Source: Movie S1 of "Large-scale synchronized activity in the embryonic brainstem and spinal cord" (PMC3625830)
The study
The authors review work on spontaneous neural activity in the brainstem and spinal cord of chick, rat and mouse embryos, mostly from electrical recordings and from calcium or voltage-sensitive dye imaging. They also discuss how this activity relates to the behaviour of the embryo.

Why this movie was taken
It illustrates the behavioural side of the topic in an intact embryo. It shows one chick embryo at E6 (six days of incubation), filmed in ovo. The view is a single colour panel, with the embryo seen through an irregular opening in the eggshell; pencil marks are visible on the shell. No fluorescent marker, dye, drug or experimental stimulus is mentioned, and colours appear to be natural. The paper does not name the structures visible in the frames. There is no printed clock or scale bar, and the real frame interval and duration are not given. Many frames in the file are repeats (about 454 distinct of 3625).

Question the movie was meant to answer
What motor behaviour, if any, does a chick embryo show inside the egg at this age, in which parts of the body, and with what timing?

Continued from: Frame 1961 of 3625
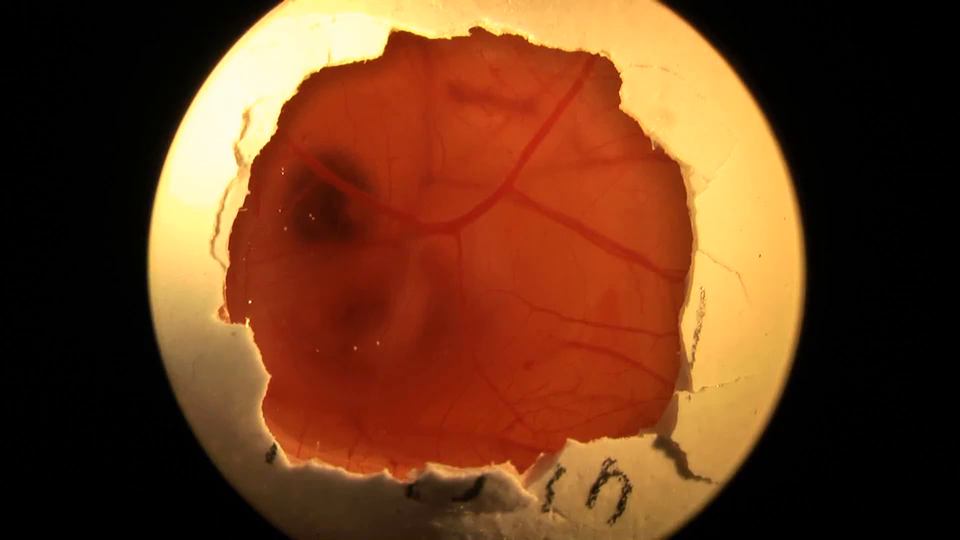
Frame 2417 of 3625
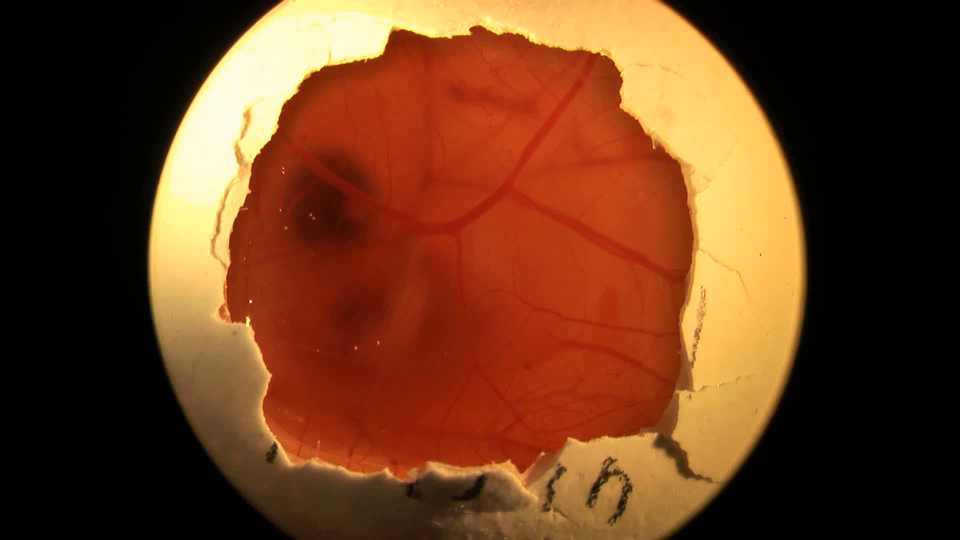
The embryo breaks its rest with a third bout, after only about 210 quiet frames, and then rests again. From about frame 2003 the eye makes a small outward movement, about a tenth of its diameter, with its pale notch more open, while the band scarcely shifts. By frame 2045 the trunk swings inward almost as far as in the earlier overshoots, the band blurring and lying straighter and the dark region fading. The head goes only about three-quarters as far as in those overshoots. The embryo holds that posture and eases out of it by about frame 2094, the longest inward posture so far. A second small outward swing follows near frame 2108, then slight head movement, and the embryo is still from about frame 2157 to 2417.

The order out, in past rest and out repeats that of the first two bouts, with weak outward swings and a sustained inward one. Circuits firing after a short rest may still be partly depressed, so fewer axial motoneurons may join the outward bursts, while the held inward posture suggests lasting tone in the opposing muscles. A slow amniotic contraction could also hold the body there. No independent limb movement is clear.

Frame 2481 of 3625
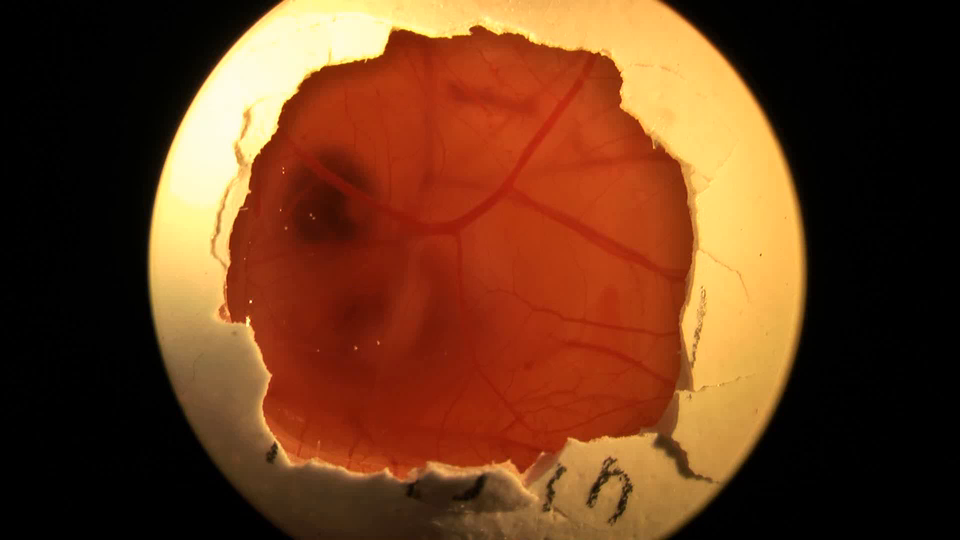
The embryo stays at rest to about frame 2481. The eye and its pale notch keep their place beneath the large vessel, and the band and dark region hold theirs, so axial muscle produces no visible bending of the neck or trunk. This quiet has lasted about 320 frames since the third bout. It is already longer than the rest of about 210 frames before that bout, but only about a quarter of the first long rest, so the spacing of episodes varies widely. Spinal and brainstem synapses recovering from depression would fit the silence; muscle too weakly driven to move the body, or a resting amnion, would look the same.

The dark region varies slightly from one moment to the next while the eye stays put, but about as little as the neighbouring pale band, and without a regular beat. If it is the heart, its filling and emptying cannot be separated here from image flicker. No limb movement is visible.

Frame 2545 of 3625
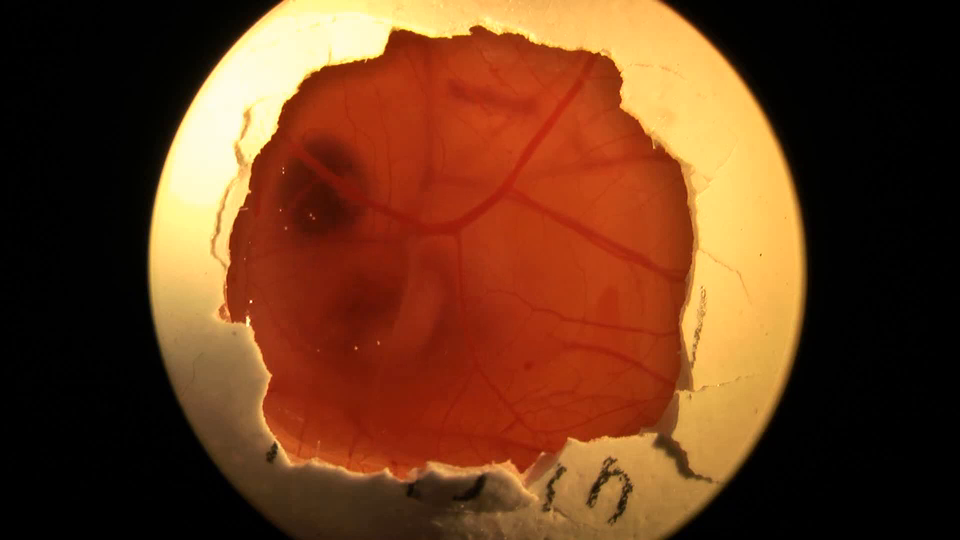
The embryo ends its rest and begins a fourth bout, again swinging out, in and out. By frame 2492 the eye has moved outward, away from the trunk. It is back near rest by about frame 2507 and then moves past it by frames 2513 to 2524, while the pale band blurs and lies straighter and the dark region fades. It swings outward again by frame 2545 as the band sharpens into a broad curve.

This rest lasted about 320 frames, against about 1200 and 210 for the two before it, so episodes recur but not on a fixed clock. Spinal and brainstem networks probably fire once enough synapses have recovered, and chance activity may set the exact moment.

On the first swing the head moves well out without the band broadening, as in the weaker opening of the third bout, so neck and trunk muscle may be recruited partly independently. That favours active bending over rigid rocking, though an uneven amniotic squeeze on a flexible embryo remains possible. The band's straightening and curving suggests trunk bending, but rolling could mimic it, and no separate limb movement is clear.

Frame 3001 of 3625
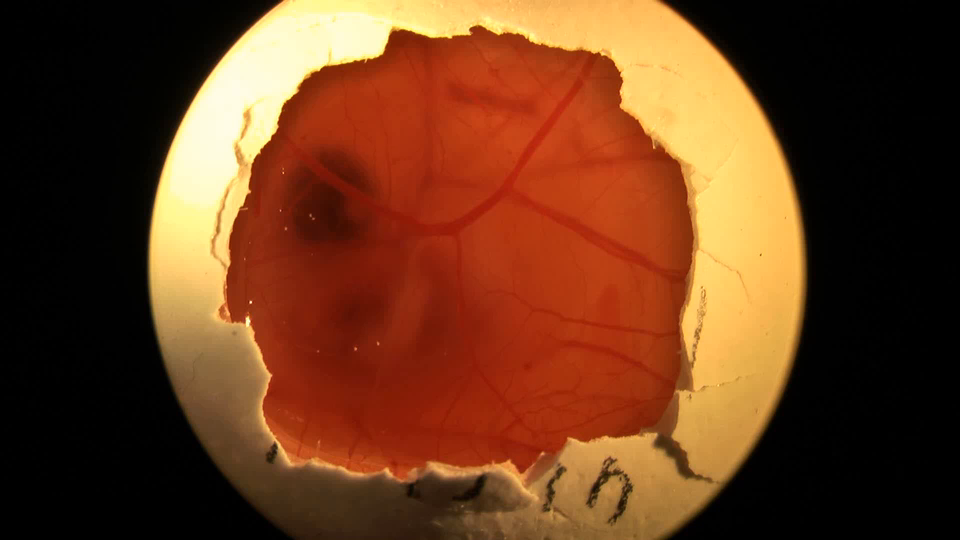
The embryo ends its fourth bout and goes quiet again. The head carries its outward swing on to about frames 2549 to 2556 while the trunk is already coming back, as in the second bout. By about frame 2577 the eye has returned toward the trunk with its pale notch reopened, while the band has narrowed and lost its sharp edge, as expected if neck and trunk relax and the body sinks from the membranes. From there to frame 3001 head and trunk hold their relative positions.

Four bouts, each followed by stillness, make episodic output the best description of this behaviour. The bouts have become shorter, from about 300 frames for the first to about 100 for this one, perhaps because spinal and brainstem networks depress after fewer cycles; resting amniotic muscle could still mimic the pause. The head settles close to its earlier resting posture, so tissue elasticity and buoyancy probably set that position once axial muscle is silent. No separate limb movement is visible.

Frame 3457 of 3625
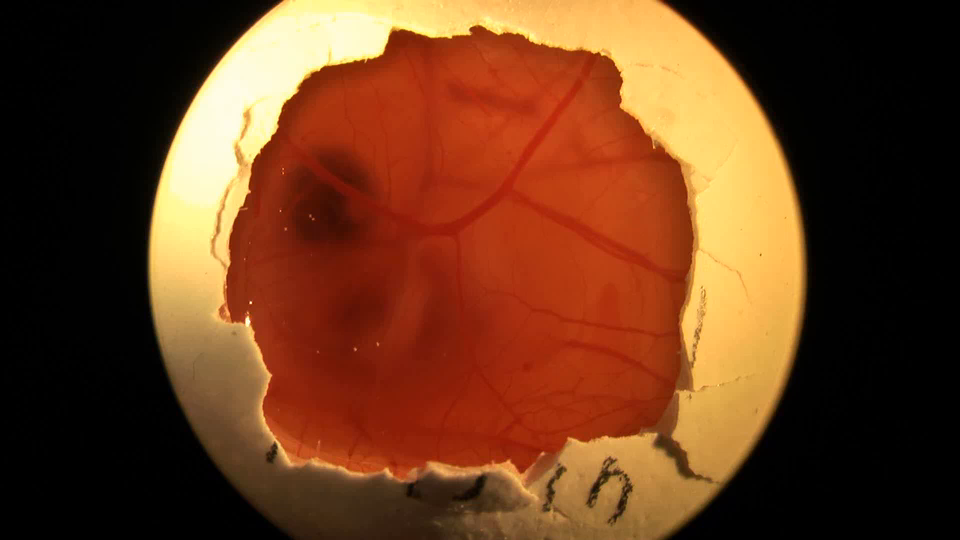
The embryo remains at rest after its fourth bout. Through frame 3457 the eye keeps its place beneath the large vessel, and the band and dark region hold theirs, with no opposite head-trunk displacement.

This quiet, about 880 frames, is now far longer than the second and third rests, of about 210 and 320 frames, yet only about three-quarters as long as the first. It therefore stays within the range already seen, and gives no sign that the embryo is failing or has lost the ability to move. It also follows the shortest bout so far, so rest length does not simply follow how long the embryo has just moved. If spinal and brainstem synapses are recovering from depression, they may already be able to support another burst, with chance firing deciding when it starts. Resting amniotic muscle remains an equally good explanation for the stillness.

Slight changes in the eye's notch, band and dark region are too small to separate from image flicker. No limb movement or regular heartbeat is visible.

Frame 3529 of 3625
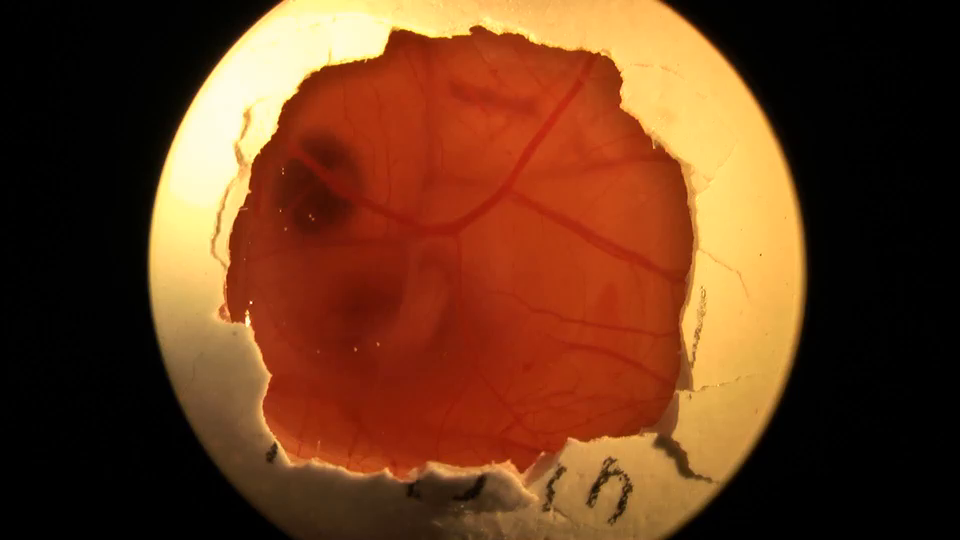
The embryo ends its fourth rest with a fifth bout, again swinging out, in past rest and out. By frame 3469 the eye has moved away from the trunk while the pale band broadens and curves. Head and trunk return close to rest by about frame 3487. The trunk then swings sharply past its resting place by frame 3493 and the head follows, staying inward through 3517, as the band straightens and blurs and the dark region beside it fades. By frame 3529 the eye has swung far outward and the band is again a sharp curve with a rounded upper end.

All four earlier bouts opened in this order, so the networks probably produce a patterned sequence, perhaps alternating drive to opposing axial muscles. The trunk's inward swing is about as abrupt as its outward ones, so recoil alone is an unlikely cause of it. The sustained inward posture suggests held muscle tone, although amniotic contraction could produce it too. The main vessels stay fixed, and no limb moves independently of the trunk.

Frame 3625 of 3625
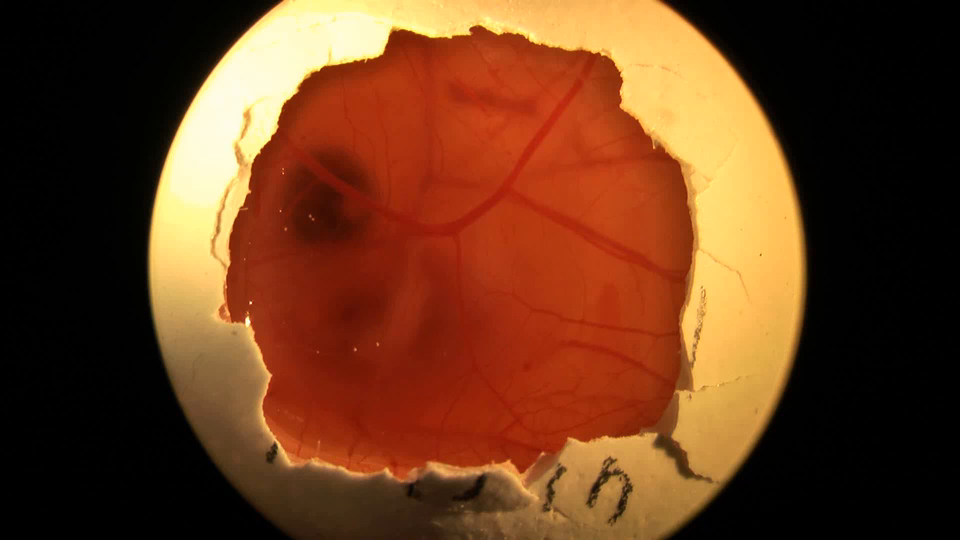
The embryo relaxes from its outward swing and settles, so the fifth bout is probably ending. Trunk and head again release out of step: by frame 3545 the pale band has narrowed and lost its rounded end while the eye is still held outward, rolling enough to open its pale notch. By about frame 3571 the eye has eased back toward the trunk, and head and trunk then stay nearly still. The second and fourth bouts ended in the same order, which favours neck and trunk muscle switching off at different times over rigid rocking by the amnion. A flexible head trailing in fluid would also lag. This stillness lasts only about 50 frames, so another swing could have followed.

Overall, the movie shows irregular clusters of head and trunk bending separated by rests of very different lengths, as expected if spontaneous spinal and brainstem bursts depress and then recover, with chance setting the moment of restart. It cannot prove that neural drive, exclude amniotic contraction or give true timing, and no independent limb movement is visible.

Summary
A six-day chick embryo floats in amniotic fluid beneath extraembryonic vessels. From other work, immature spinal and brainstem networks at this age fire spontaneous bursts. At E4 to E6 the bursts usually begin in the upper cervical cord and lower medulla and depend largely on nicotinic cholinergic transmission, with GABA and glycine also excitatory (PMC4981603). The networks then depress and recover, and motoneurons carry the bursts to muscle.

The embryo moved in five bouts. In the first (about frames 85–386) it made three unequal outward excursions of head against trunk, with an inward overshoot after the first and a small trunk movement near 309. It then rested until about 1604. The second bout (about 1604–1786, including small trunk movements after 1723), third (2003–2157), fourth (2479–2577) and fifth (3459–3571) each swung out, in past rest, and out again. The rests between bouts lasted about 1220, 210, 320 and 880 frames. The embryo settled near a similar posture each time, probably set by tissue elasticity and buoyancy. The main vessels stayed nearly fixed, so the egg was not jogged. Neural bursts probably drove the bending, but contraction of amniotic smooth muscle was not excluded.

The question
The movie answers this partly. The embryo shows repeated bending or rolling of head and trunk, with eye and pale band moving oppositely (frames 129, 217, 361, 1616–1681, 2045–2108, 2521–2545, 3469–3529). The largest head swings are about 0.4 eye diameter outward and 0.2 inward. No limb movement could be separated from trunk movement. The pale band could be trunk or a limb bud, and blood and membranes hide much of the body, so limb movement is not ruled out. Timing is episodic and irregular: bouts of about 100–300 frames, separated by rests that vary about sixfold. No further excursion was found within the rests. Repeated frames and an unknown frame interval leave true rates and durations unmeasured, and the movie alone cannot prove that the movement is neurally driven.

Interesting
1. All five bouts open out, in past rest, and out (inward peaks near 169–176, 1660–1667, 2052–2059, 2521 and 3501–3508). In the second, fourth and fifth the embryo is back near rest before a sharp inward step begins, which argues against simple recoil. Opposing axial muscles may be driven in turn. Confidence is high for the sequence, low for the cause. Bilateral axial muscle recordings, with curare to silence skeletal muscle but probably spare the amnion, would separate alternation, recoil and amniotic rocking.

2. Trunk and head are coupled but not rigidly. The head's sideways swing follows the band by about seven file frames in all five bouts, close to the spacing of distinct images. Trunk movements with little head movement occur near 309 and 1737, and a head swing without outward band movement opens the fourth bout (2493). Neck and trunk motor pools may be recruited differently, or the head may simply lag in fluid. Confidence is moderate for the dissociation, low for the cause. Simultaneous neck and trunk nerve recordings would test this.

3. Rest length does not track the preceding bout: bouts of about 300, 180, 155 and 100 frames preceded rests of 1220, 210, 320 and 880. The longest rest followed the longest bout, but the next longest followed the shortest. Depression may only set a minimum pause, with chance activity deciding when the next burst starts. Confidence is low with four complete rests. Hours of filming at known frame rate, plus stimulation during rests to probe recovery, would test it.

